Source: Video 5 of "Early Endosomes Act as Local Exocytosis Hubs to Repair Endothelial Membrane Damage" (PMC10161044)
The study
The authors injure the plasma membrane of cultured human umbilical vein endothelial cells (HUVEC), mostly with a two-photon laser, film internal compartments live, and test which of them, and which calcium signals, take part in repair.

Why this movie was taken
It is an experiment without wounding. Histamine (100 µM), a physiological stimulus known to raise calcium inside these cells, is added during filming. The cells express GFP-2xFYVE (green), a marker of early endosomes, which appear as bright dots. Calcium itself is not imaged here. There is one panel; a label in the frames says before or after histamine addition. White arrows mark example endosomes chosen by the authors. The printed clock (read as min:s) runs from -00:21 to 02:09, with 0 the time of histamine addition; 94 frames, so about 1.6 s apart on average (calculated from the clock). The scale bar is 10 µm according to the matching figure.

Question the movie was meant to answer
What, if anything, happens to the GFP-2xFYVE endosomes, in number and position, after histamine is added?

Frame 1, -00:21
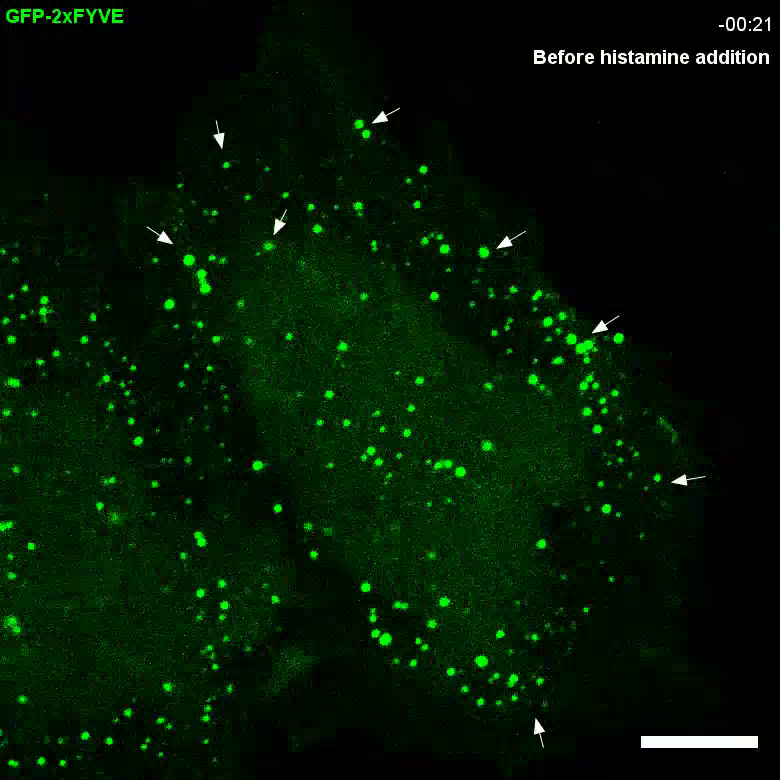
These endothelial cells are unwounded and resting, and each keeps a large population of early endosomes, the compartments that receive freshly internalised membrane and cargo and sort them for recycling or degradation. The 2xFYVE probe binds PI3P, a lipid made on early endosomes mainly by the kinase Vps34, so each dot reports a PI3P-rich membrane rather than the vesicle's contents. The faint haze, stronger over the thick central part of the cell, is probably unbound probe in the cytosol and perhaps the nucleus.

Well over a hundred endosomes are spread through the cells, from the central region to the thin margin, with a dense group beside the free edge. They range from barely resolved dots to larger bodies, and some touch, as expected where endosomes dock and fuse, though one frame cannot show fusion. Several of the arrowed ones lie near the cell border.

In endothelium, histamine acts mainly through H1 receptors, Gq and phospholipase C; the IP3 produced releases calcium from the ER, and calcium entry follows. The experiment asks whether that signal, without a wound, is enough to mobilise these endosomes, for instance to fuse with the plasma membrane. A vanishing dot could mean fusion, but also PI3P loss, probe release or movement out of focus.

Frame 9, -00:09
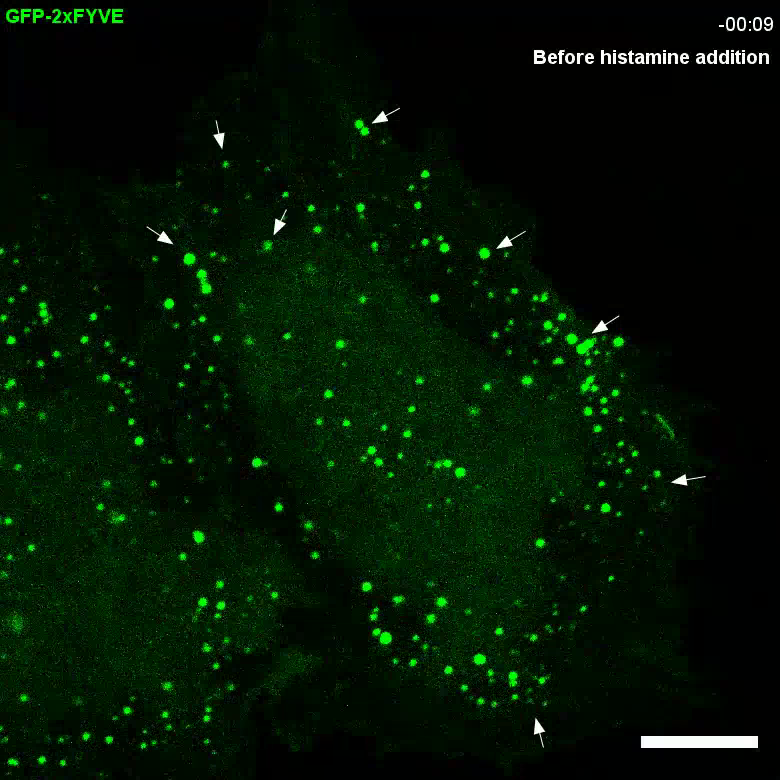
The early endosomes are in their resting state: most hold position with small jitters while a few travel. Nearly all of the larger ones can be followed across these 12 s, including those at the arrows, so the population keeps its number and layout before any histamine. Most are probably tethered or confined by cytoskeleton and crowded cytoplasm.

One endosome over the central part of the cell shows the other behaviour. It stays put for several seconds, then moves about 3 µm in roughly 5 s. A pause followed by a run of that speed suggests transport along a microtubule by dynein or a kinesin, though neither is labelled. It ends fainter, which could simply mean it left the focal plane.

In the neighbouring cell, two touching endosomes now appear as one larger body, so they may have fused or may only overlap. Individual movements, fading and apparent mergers therefore occur without stimulus, and a histamine effect must exceed this background.

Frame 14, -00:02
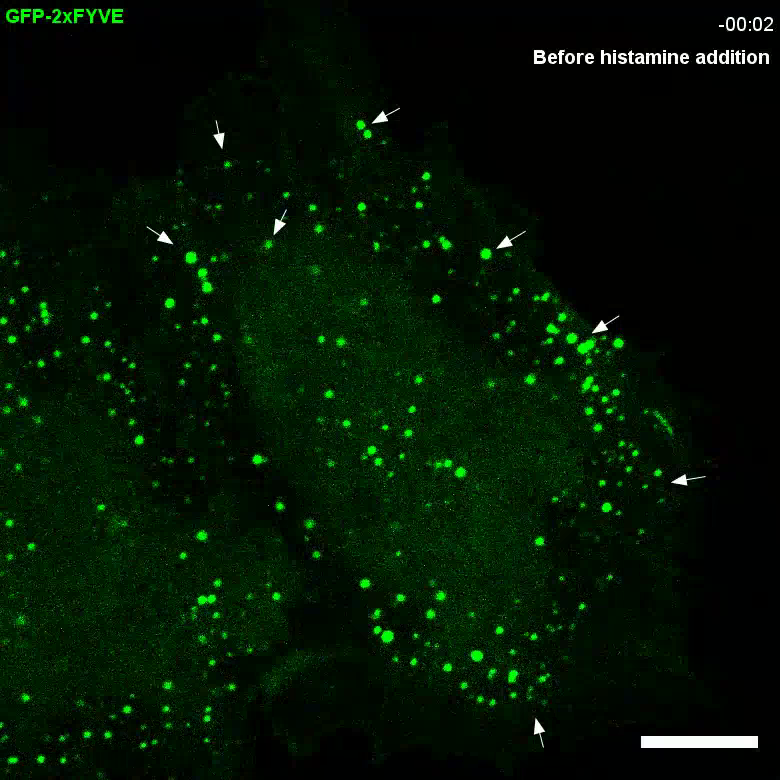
The endosomes are still unstimulated, and this last stretch of baseline shows ordinary transport and contact without any change in their number or layout. The arrowed endosomes all remain.

One endosome over the central part of the cell travels about 3 µm in 7 s, roughly 0.4 µm/s, advancing in the same direction at nearly every step while its neighbours barely move. Such directed motion is better explained by a motor on a microtubule than by diffusion, though neither is labelled.

In the neighbouring cell, two endosomes about 1.6 µm apart close to about 0.9 µm, an approach that can precede docking, but they stay distinct. The arrowed pair near the upper border instead separates slightly, so contact there has not led to fusion. A few small endosomes dim over the central region, probably by shifting in depth. Resting turnover thus looks modest, and a rapid loss of many endosomes after histamine would stand out.

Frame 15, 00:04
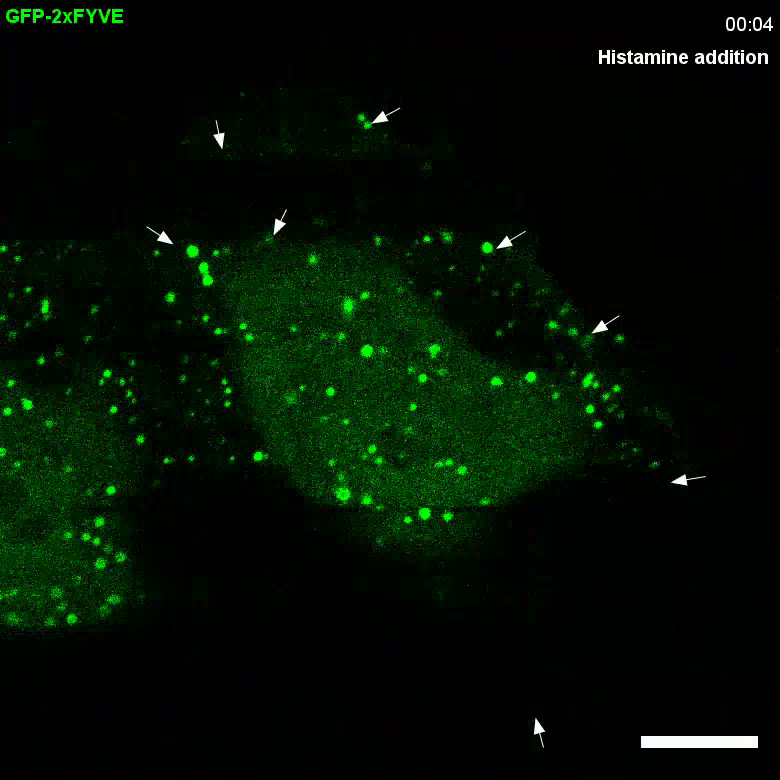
The cells have just met histamine, but the abrupt disappearance of endosomes cannot be read as a response. The lower part of both cells lost its endosomes and its cytosolic probe together, along straight, scan-aligned boundaries, which points to focus jumping as liquid was added. Fusion or PI3P loss would remove dots but leave the haze, or even raise it as probe was released.

The plane has probably moved up into the thick cell body: the central haze now has a rounded outline, the thin margin has faded, and several large endosomes unseen 6 s earlier appear over the centre. These are more likely residents of another depth than new compartments, so the cell stores endosomes through its height.

Where focus held, many endosomes persist: two large arrowed ones and a central cluster keep their arrangement, and the arrowed upper pair remains, dimmer. Any histamine effect must be judged once focus returns.

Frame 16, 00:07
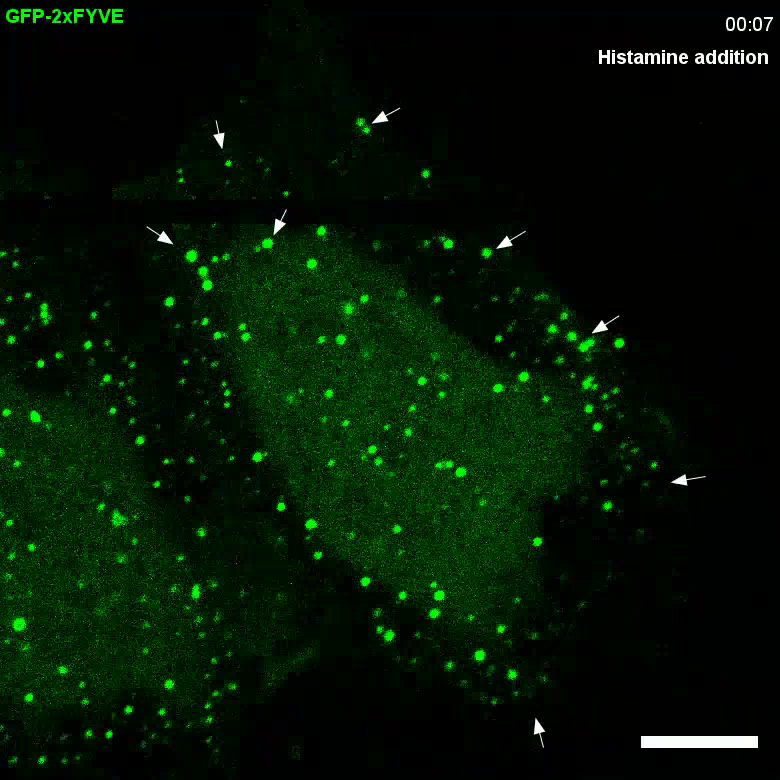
Most of the endosomes that vanished at histamine addition are back within about 3 s, so the cells had not fused or dissolved them. Across the lower half of both cells the dots and the cytosolic haze return together, and rebuilding so many PI3P-rich compartments at once is implausible, which strengthens the focus explanation. Focus is not fully restored, however. The haze over the thick body is about a third brighter than at rest and sharply outlined, while the outermost thin margin is still dark, so the plane probably still lies somewhat high in the cell.

Several large endosomes that appeared over the centre at 00:04 are now gone, as expected if they sit at another depth, while a central group beneath them in the view keeps its arrangement throughout. Most arrowed endosomes can be seen again, including the ones near the upper border and at the free edge; the lowest arrow has no clear partner yet, and a strip across the upper cell is still blank, so a full count is not possible.

No histamine response is evident so far. In HUVEC, calcium usually rises within seconds to tens of seconds of histamine, so the signal may only be starting, and any endosome loss could still follow.

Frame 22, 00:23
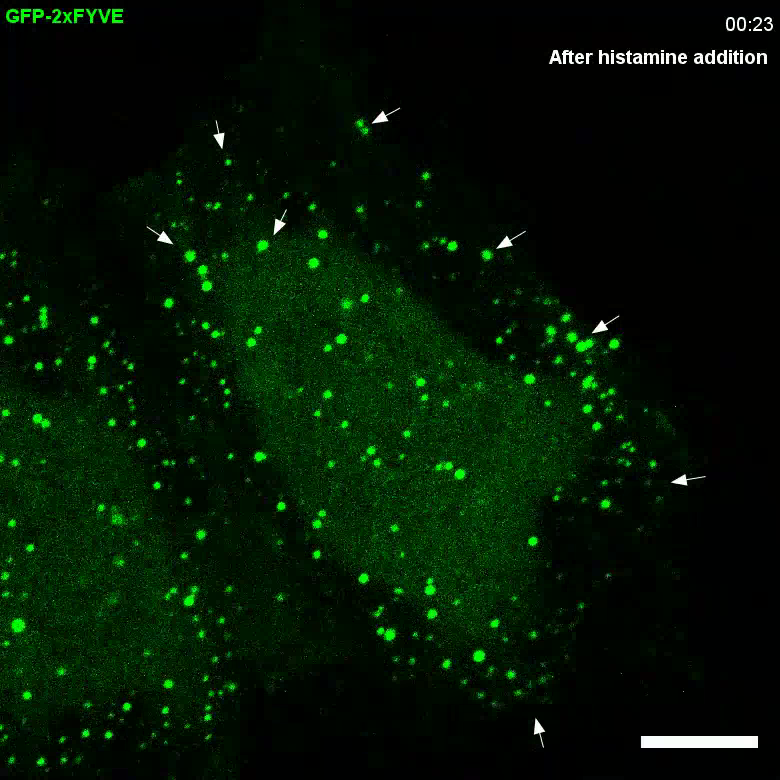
The endosomes have come through the first 23 s of histamine without a visible loss or redistribution. The strip that was blank at 00:07 again contains endosomes, the arrowed ones can still be found, and a dim cluster of small ones lies near the lowest arrow. This supports the focus explanation. In other HUVEC work, 100 µM histamine usually raises calcium by now, so if these cells responded, the early signal has not caused bulk fusion or PI3P loss. A delayed effect remains possible.

Individual traffic continues. At the lower border of the central cell body, a small endosome lingers, then covers about 3 µm in roughly 4 s and ends beside a larger one. Such a run again suggests microtubule transport, possibly toward docking, though the two remain distinct. Near the opposite border, another endosome drifts inward while gradually dimming, more consistent with a change in depth or PI3P than abrupt fusion. Similar events occurred before histamine.

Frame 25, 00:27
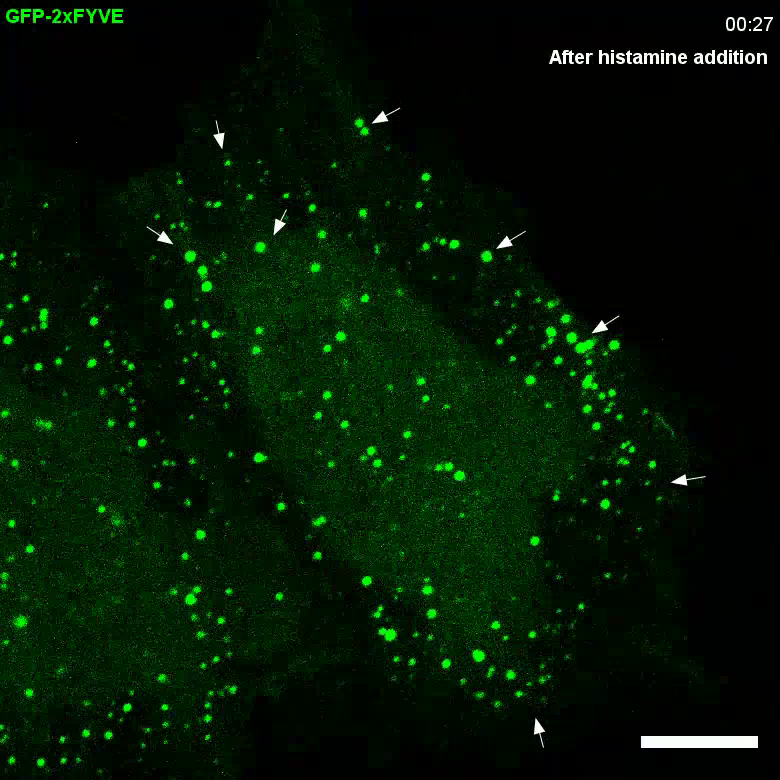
The endosomes still show no collective response 27 s into histamine: the arrowed ones persist, the group at the free edge keeps its layout, and a row of three over the central cell body holds its arrangement. The arrowed upper pair is again resolved as two bodies, so that contact has not become fusion.

Small endosomes in the thin margin look sharper while a few over the thick body fade. One of these, near the lower side of the central cell body, dims over successive frames and is lost by 00:27. With margin and centre changing in opposite ways, a slight downward focus drift probably explains much of this, although fusion or PI3P loss cannot be excluded for that single endosome.

At the border facing the neighbouring cell, two endosomes under 1 µm apart swing side by side, then appear as one elongated body. They may be docking or fusing with each other, or only overlapping; similar contacts occurred before histamine.

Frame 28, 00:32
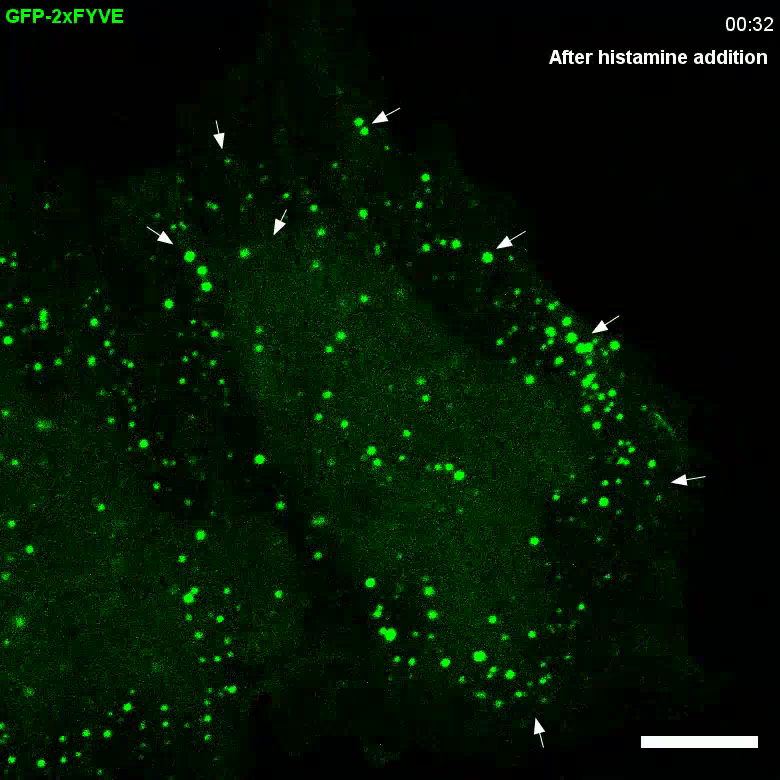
The endosomes still show no collective loss 32 s into histamine; individual transport continues within a stable population. The arrowed endosome at the upper edge of the thick cell body is the clearest mover: it hardly shifts at first, then travels about 1.4 µm toward the neighbouring arrowed row, at roughly 0.4 µm/s, dimming slightly as it goes. That matches the directed runs seen before histamine, so it is probably motor transport rather than a response. The pair near the upper border stays two bodies, and the free-edge group and central row keep their layout.

Along the border facing the neighbouring cell, a small endosome protrudes briefly from a larger one, which then looks single and round. They may have fused or simply overlapped. A second close contact further down stays elongated and fades, so it gives no clear sign of fusion.

The haze and several endosomes over the thick body dim together, consistent with further focus drift, perhaps with bleaching; probe released by widespread PI3P loss should instead brighten the cytosol.

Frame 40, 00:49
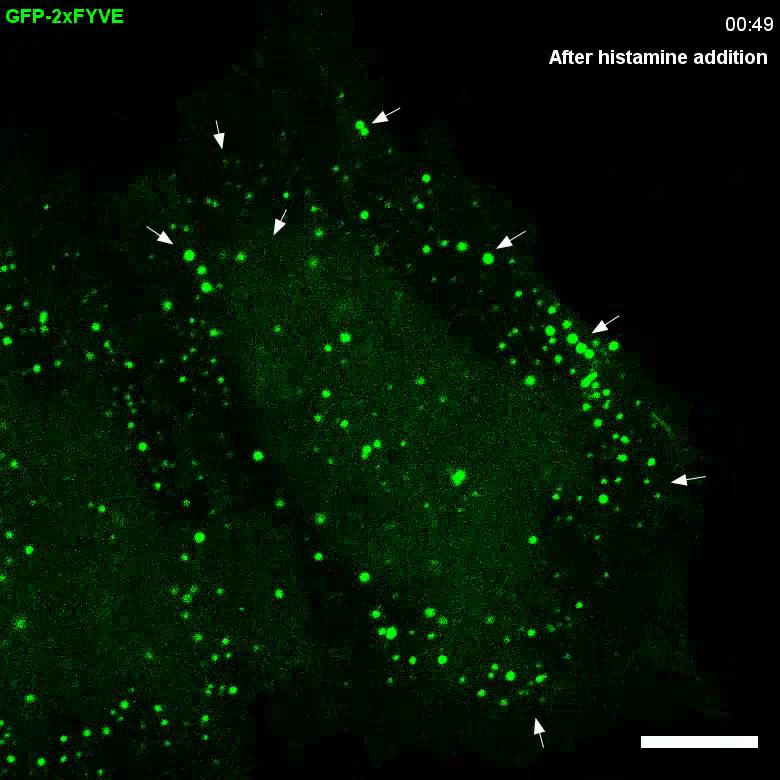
The endosomes keep moving and meeting one another, with no collective loss 49 s after histamine. Over the central cell body, members of the row of three draw together and by about 00:41 form one larger body that stays compact to 00:49. Two or more have probably docked or fused with each other, although individual membranes are not resolved. This consolidates endosomes and is different from fusion with the plasma membrane. The arrowed upper pair also draws closer, its centres going from about 0.9 to 0.6 µm apart.

A large endosome near the lower margin seems to vanish, but it has actually travelled. It holds still until about 00:41, then runs inward about 4 µm in 8 s, dimming, and ends beside another endosome. The speed again suggests microtubule transport, and the dimming a change in depth.

In the arrowed free-edge group, a merged-looking body resolves into two, so contact there was not fusion. Several small endosomes over the thick body fade, and the one at the leftmost upper arrow dims in place to about a third of its 00:32 signal. With no brighter cytosol, broad probe release is unlikely, but individual fusions cannot be excluded.

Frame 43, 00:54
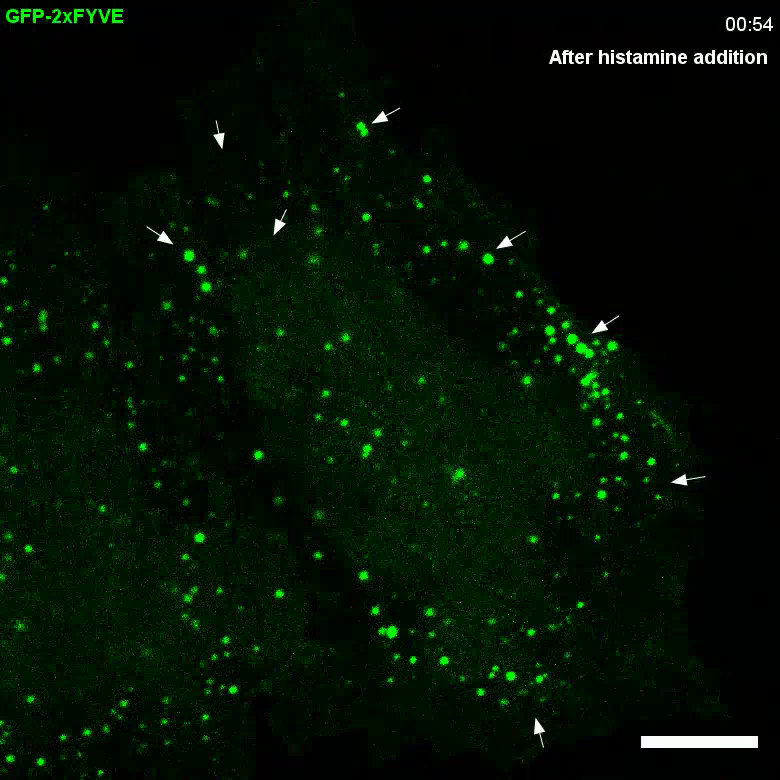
The larger endosomes keep their layout 54 s into histamine, but many small ones now dim together. The number of readily detected bright endosomes falls by about a sixth since 00:49, while the cytosolic haze over the thick body falls by about a quarter. Probe released by fusion or PI3P loss would brighten the haze, so focus drift or bleaching is the more likely cause of this shared fading, which is strongest over the thick body. There is no movement toward the cell border.

The free-edge group and the large endosomes near the lower margin stay in place, and the arrowed upper pair stays in contact. The body formed from the central row remains compact, which fits docking or fusion better than a chance overlap, though it begins to dim. Contacts elsewhere are reversible: a small endosome beside an elongated pair over the central cell body moves about 1 µm away within 5 s and stays distinct.

The already faint endosome at the leftmost upper arrow is now undetectable. Fusion with the plasma membrane or PI3P loss remains possible for it and for some of the small ones, but gradual fading cannot show either.

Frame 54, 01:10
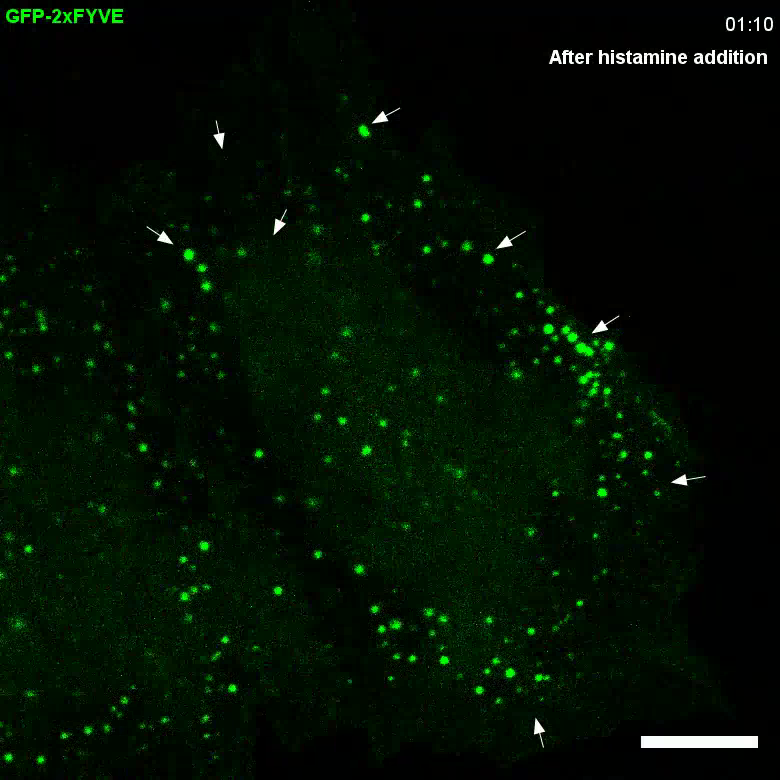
The larger endosomes mostly persist 70 s into histamine, while fading continues across the thick cell body. The most abrupt change is in the body formed from the central row: it is bright at 00:54, but by 00:57 only two blurred patches about 1 µm apart are left, and they linger to 01:10. Either one member has separated from the group, or a neighbour at another depth lies beside it, so complete fusion of the row is not established. Broad, blurred signal that stays in place suggests endosomes that have left the focal plane, although partial PI3P loss is possible; a lasting remnant gives little support for fusion with the plasma membrane.

Many other endosomes over the thick body look dim and blurred too, and the cytosolic haze weakens further, which again points to focus, perhaps with bleaching, rather than to released probe. Near the lower margin, the largest endosome fades over several seconds from about 01:03, while another becomes visible nearby, perhaps rising into focus.

The elongated central pair now looks round, and the arrowed upper pair is no longer resolved as two, so each may be fusing or overlapping end-on. The free-edge group keeps its layout, with no collective movement toward the border.

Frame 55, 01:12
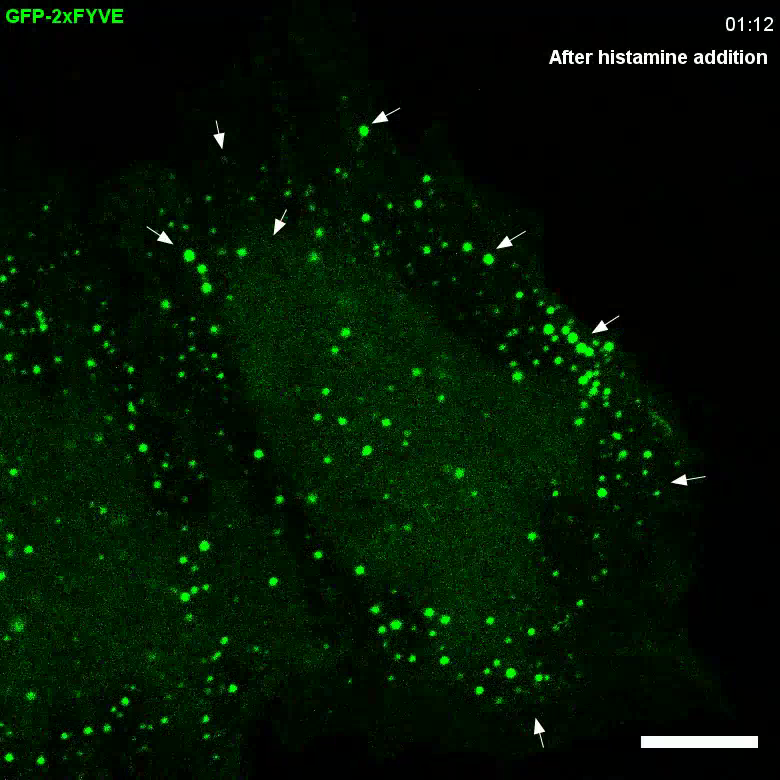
The early endosomes regain signal across both cells within about 2 s, which shows that much of the preceding fading was not lost membrane or lost PI3P. Dim, blurred endosomes over the thick body become compact and bright again, small ones reappear near the upper margin, and the number that can be detected rises by about a third. The cytosolic haze rises with them, by about half. Probe released from endosomes would brighten the haze while dimming the dots, and bleaching would not reverse, so focus has probably returned.

The blurred body left from the central row is again a compact, bright endosome, with a fainter companion about 1 µm beside it. It therefore probably left the focal plane and came back, and at least part of the row still exists; whether the companion is a former member of the row or a neighbour at another depth is not clear.

The recovery is incomplete. The endosome at the leftmost upper arrow remains barely detectable, so for this one, fusion with the plasma membrane, PI3P loss or movement stays possible. Between the cells, one endosome shifts about 0.9 µm, near the earlier transport speed. The free-edge group holds its layout, with no collective response 72 s into histamine.

